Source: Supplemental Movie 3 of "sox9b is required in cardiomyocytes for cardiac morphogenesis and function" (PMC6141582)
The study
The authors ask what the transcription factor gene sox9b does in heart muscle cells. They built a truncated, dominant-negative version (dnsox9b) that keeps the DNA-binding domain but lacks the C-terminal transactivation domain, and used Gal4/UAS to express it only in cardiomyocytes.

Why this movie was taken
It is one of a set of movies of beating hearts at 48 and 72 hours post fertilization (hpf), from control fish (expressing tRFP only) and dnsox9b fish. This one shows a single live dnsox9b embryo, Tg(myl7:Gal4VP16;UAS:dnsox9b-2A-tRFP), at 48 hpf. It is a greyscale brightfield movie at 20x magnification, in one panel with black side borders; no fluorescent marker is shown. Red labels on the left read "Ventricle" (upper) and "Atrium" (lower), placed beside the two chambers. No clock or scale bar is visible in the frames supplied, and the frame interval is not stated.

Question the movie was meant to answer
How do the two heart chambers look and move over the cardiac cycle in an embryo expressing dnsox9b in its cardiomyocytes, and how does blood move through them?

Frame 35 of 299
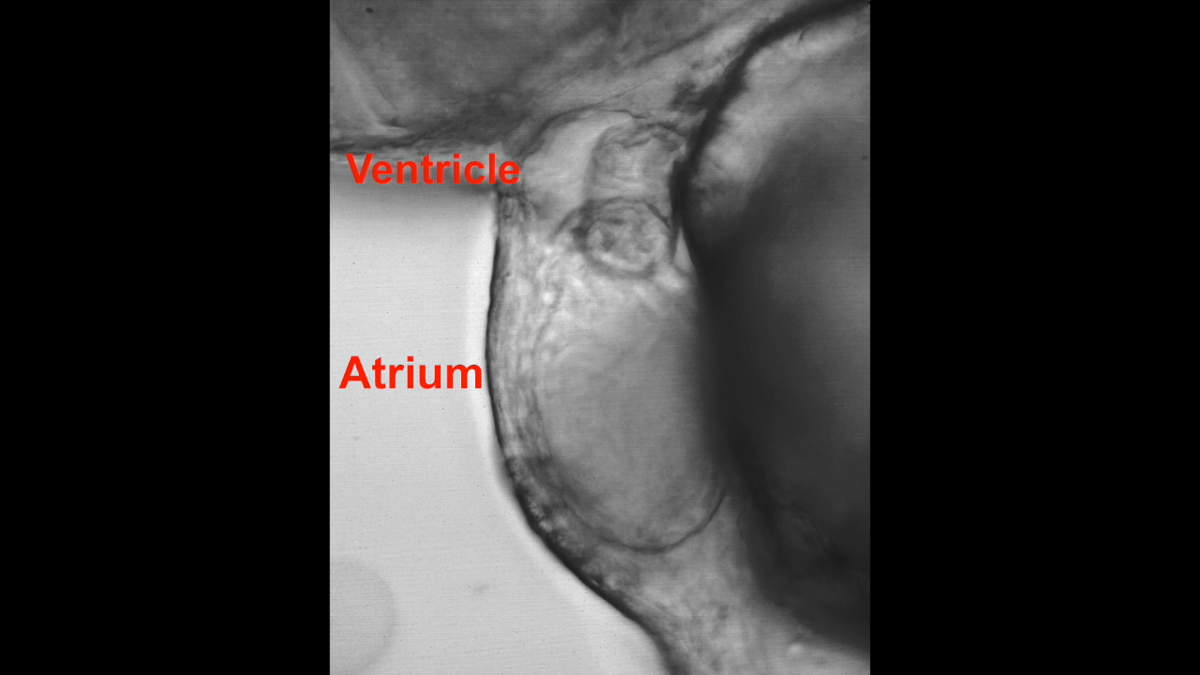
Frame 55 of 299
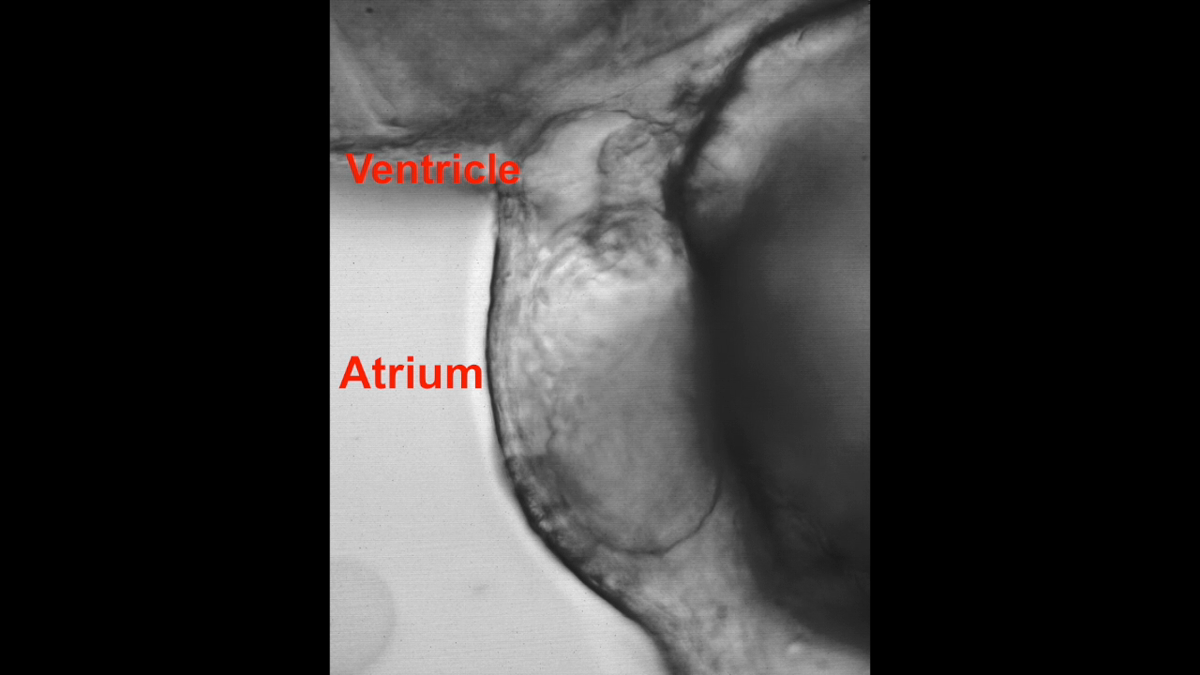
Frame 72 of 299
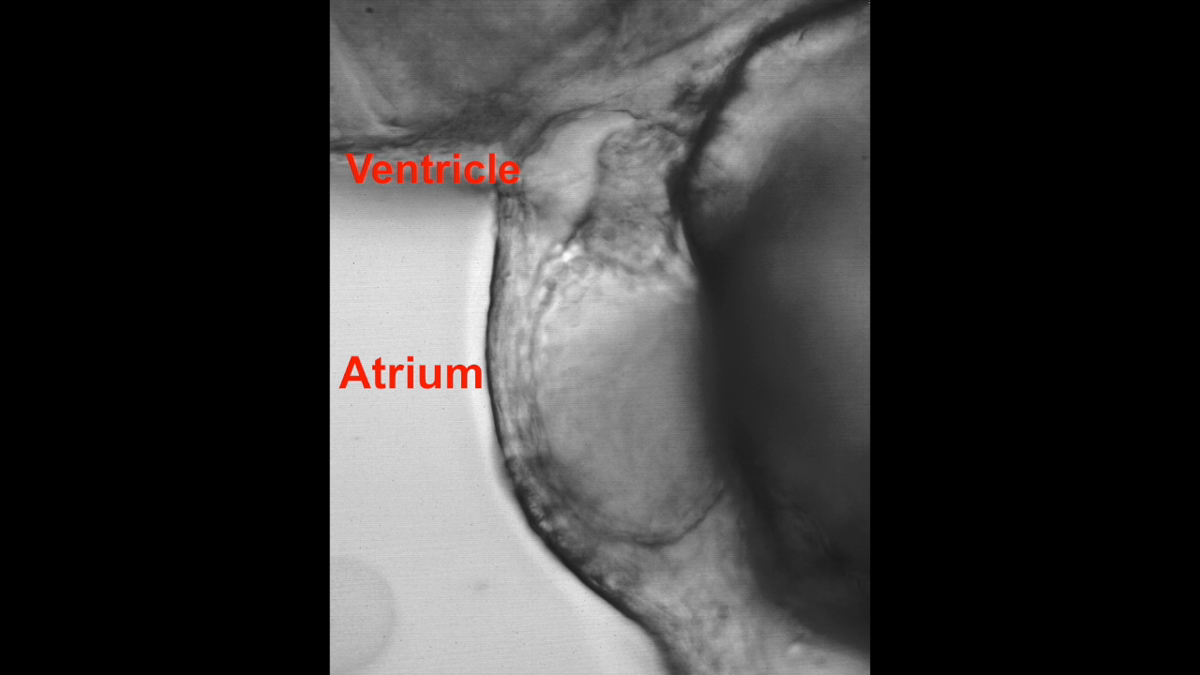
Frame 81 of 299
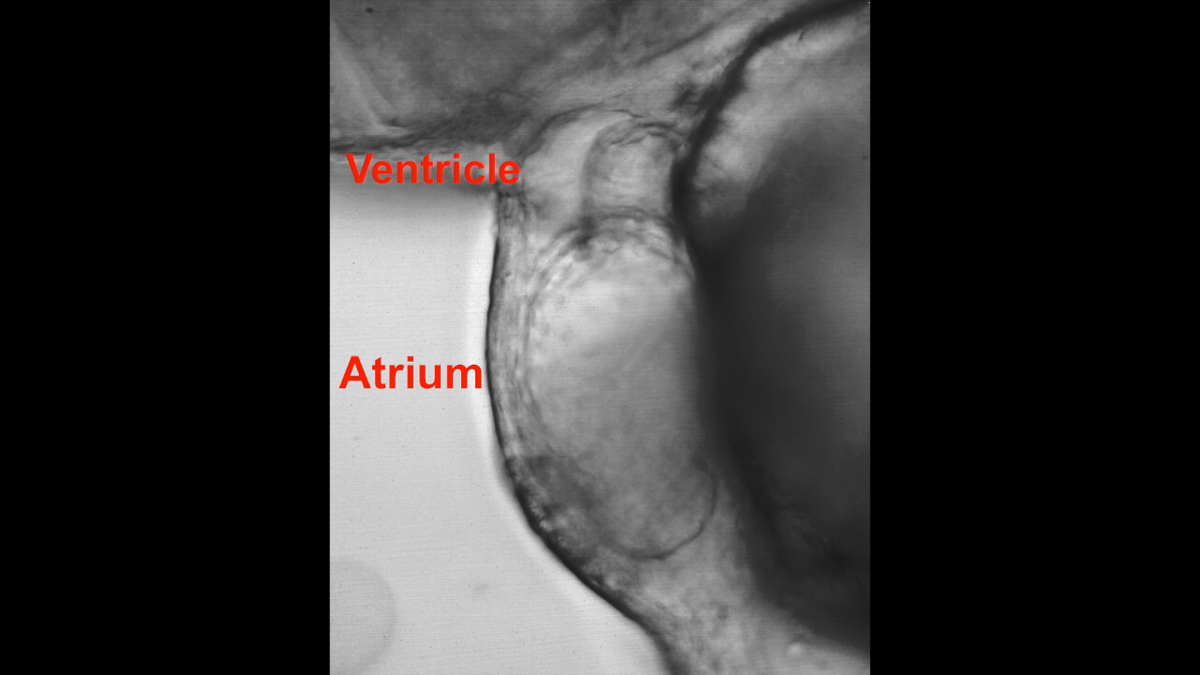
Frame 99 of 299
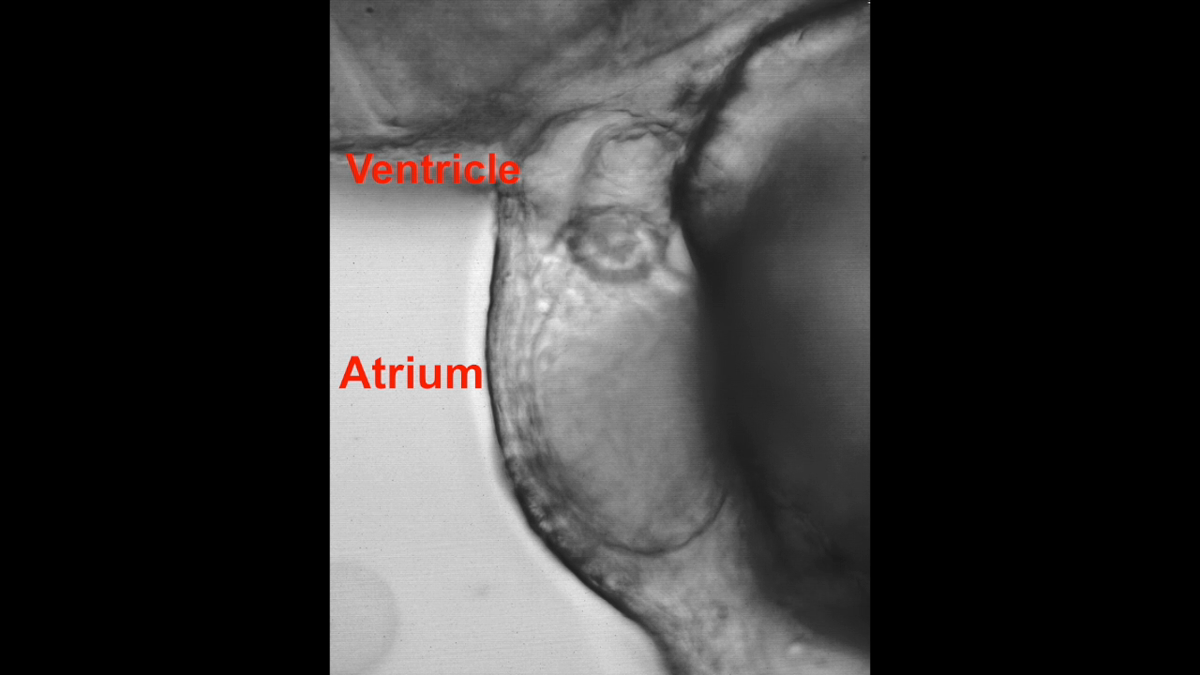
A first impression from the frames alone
The delay lengthens beyond the atrial outlet, so the failing step is probably the canal or the ventricle. From the outlet closure times, ventricular minimum follows about 25-26 frames later in first beats (1 to 27, 97 to 122, 191 to 216) and about 30-31 frames later in second beats (35 to 65, 130 to 160, 222 to 253). The outlet also closes on the dropped beats. The atrial wave thus reaches the end of the atrium each time, and most of the added delay arises after it. Lengthening before a drop is Wenckebach behaviour. The paired delays make this a more specific result than the ratio alone. Motion reports contraction, not the impulse, so slower ventricular shortening could mimic delay.

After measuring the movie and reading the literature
Ventricle skips every third beat after lengthening delay
In one fish embryo making a blocking version of the sox9b protein in its heart muscle, the atrium beats steadily but the ventricle answers the first beat promptly, the second about 7 movie frames later, and the third not at all, with most of the added wait arising after the wave has reached the atrium's exit.

What cannot be tested comes first: these movies show motion, not voltage, so neither the electrical site nor the cause can be proven.

The atrium of this dnsox9b embryo beats every 31-33 frames, while the ventricle contracts twice for every three atrial waves, repeating at 94 frames. From atrial wall to ventricular onset the second beat takes about 7 frames longer than the first in 3 of 3 pairs, a sign that held under all 108 analysis settings. The third wave gets no answer. The outlet ring nevertheless closes on all three dropped beats.

The reader's main point is where the extra delay arises. From the left ring edge, ventricular onset follows after about 4 frames and then about 10. Other landmarks soften this. With the ring's right edge or the AV roof, 4.8-5.9 of the 6.9 added frames lie beyond the outlet, and transit to those landmarks itself lengthens by 1-2 frames; upper atrial patches change the other way. So most of the delay, about 70-100%, arises after the outlet, as claimed, though a small part may not. Slow shortening is excluded as the source: inward motion is no longer in second beats.

The delay tracks recovery: waves starting ring closure 52-54 frames after the last ventricular onset pass promptly, at 27-28 late, at 20-22 not at all. That is Wenckebach behaviour. It fits slow canal muscle or a ventricle that recovers late, and the late relaxation of second beats (about 33 versus 25 frames) keeps the latter open. Whether the ring is atrial or canal muscle is undecided.

Repeats are few. Movie 4 has one dropped beat after a slightly longer delay, but its delays do not lengthen steadily. Movies 5 and 6 and both controls are 1:1. Stable 3:2 is thus in 1 of 4 dnsox9b movies; sox9b as the cause is untested, and anaesthetic or heart failure may contribute.

The paper reports a lower heart rate, a peristaltic-like wave, small cushions and lower nkx2.5, but no block was found in the passages, figures or the full supplement. If filming was at 60 frames/s, inferred from Fig. 3e, the atrium runs at 1.9/s and the ventricle at 1.27/s, so one 'heart rate' would hide two. The nearest paper opened shows 2:1 block in sensitised zebrafish embryos (PMC5090966); Nkx2-5 loss slows AV conduction in mice (PMC4001877). This is a known kind of rhythm, newly documented in one animal.

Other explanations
1. Ventricle still refractory (long action potential) rather than slow canal. For: the dropped wave arrives while the ventricle is still small; second beats relax late, about 33 versus 25 frames. Against: late refilling could instead follow from the missing atrial filling; no voltage data. About 0.4; inside the claimed 'canal or ventricle'.
2. Part of the delay inside the distal atrium. For: right-ring and roof transit lengthen by 1-2 frames. Against: left ring 0.0-0.9, upper atrial patches opposite in sign. As the main site about 0.07; as a minor part about 0.3.
3. Slower ventricular shortening. Shortening is not longer in second beats. Below 0.05.
4. An excited ventricle that fails to move visibly on dropped beats. It stays enlarged for about 20 frames without inward motion, but motion cannot exclude this. About 0.05.
5. Tricaine, mounting or a failing heart as the cause. Tricaine 0.02% is stated for morphology imaging; use for function movies not found. 2 of 2 controls are 1:1. About 0.3 as a contributor.
6. Splice, drift, focus. One chamber is regular while the other skips, three times over. Below 0.02.

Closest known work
Nearest opened: PMC5090966 (passages): miR-19b-deficient zebrafish plus terfenadine at 48 hpf show AV block read from chamber motion, ventricle skipping every other beat, tied to long action potentials. Same: embryo, stage, method type, second-degree block. Differs: 2:1, drug-sensitised, other gene, no lengthening delay in the passages read.
PMC4001877 (passages): Nkx2-5 heterozygous mouse hearts have prolonged AV delay at or beyond the atrium-AV node border; NKX2-5 mutations give AV block. Relevant because nkx2.5 is lower here, but mouse and not sox9.
PMC8583368 (passages): rnf2 loss affects the zebrafish conduction system; describes slow AVC muscle as the AV-node substitute.
PMC4763225 (passages): mog1 knockdown lowers zebrafish heart rate through hcn4; no AV block in passages read.
Abstract only: PMC8558220 (AVC transcriptome), PMC3925185 (breakdance arrhythmia), PMC11604727 (Luciani-Wenckebach history).
Left as new: the beat-by-beat 3:2 record in a dnsox9b embryo. Sox9/sox9b searches with block returned none.

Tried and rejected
My first draft said at most half a frame of the increase lies before the outlet; a landmark sweep showed this holds only for the left ring edge, so the claim is now 70-100% beyond the outlet. Dark-edge tracking of the ventricle was too noisy and replaced by optical flow. Ring velocity peaks were avoided because ventricular onset can cut them short. Movie 5's odd trace at 88-94 is a whole-heart jolt, not a drop. Movie 4's 3.5-frame delay may be an escape beat, and its first beat, after an apparent pause, has an ordinary 14.5-frame delay. The most proximal atrium (bottom to mid wall) changes by 1-1.5 frames in the opposite sense, shorter before second beats, and does not explain the delay.

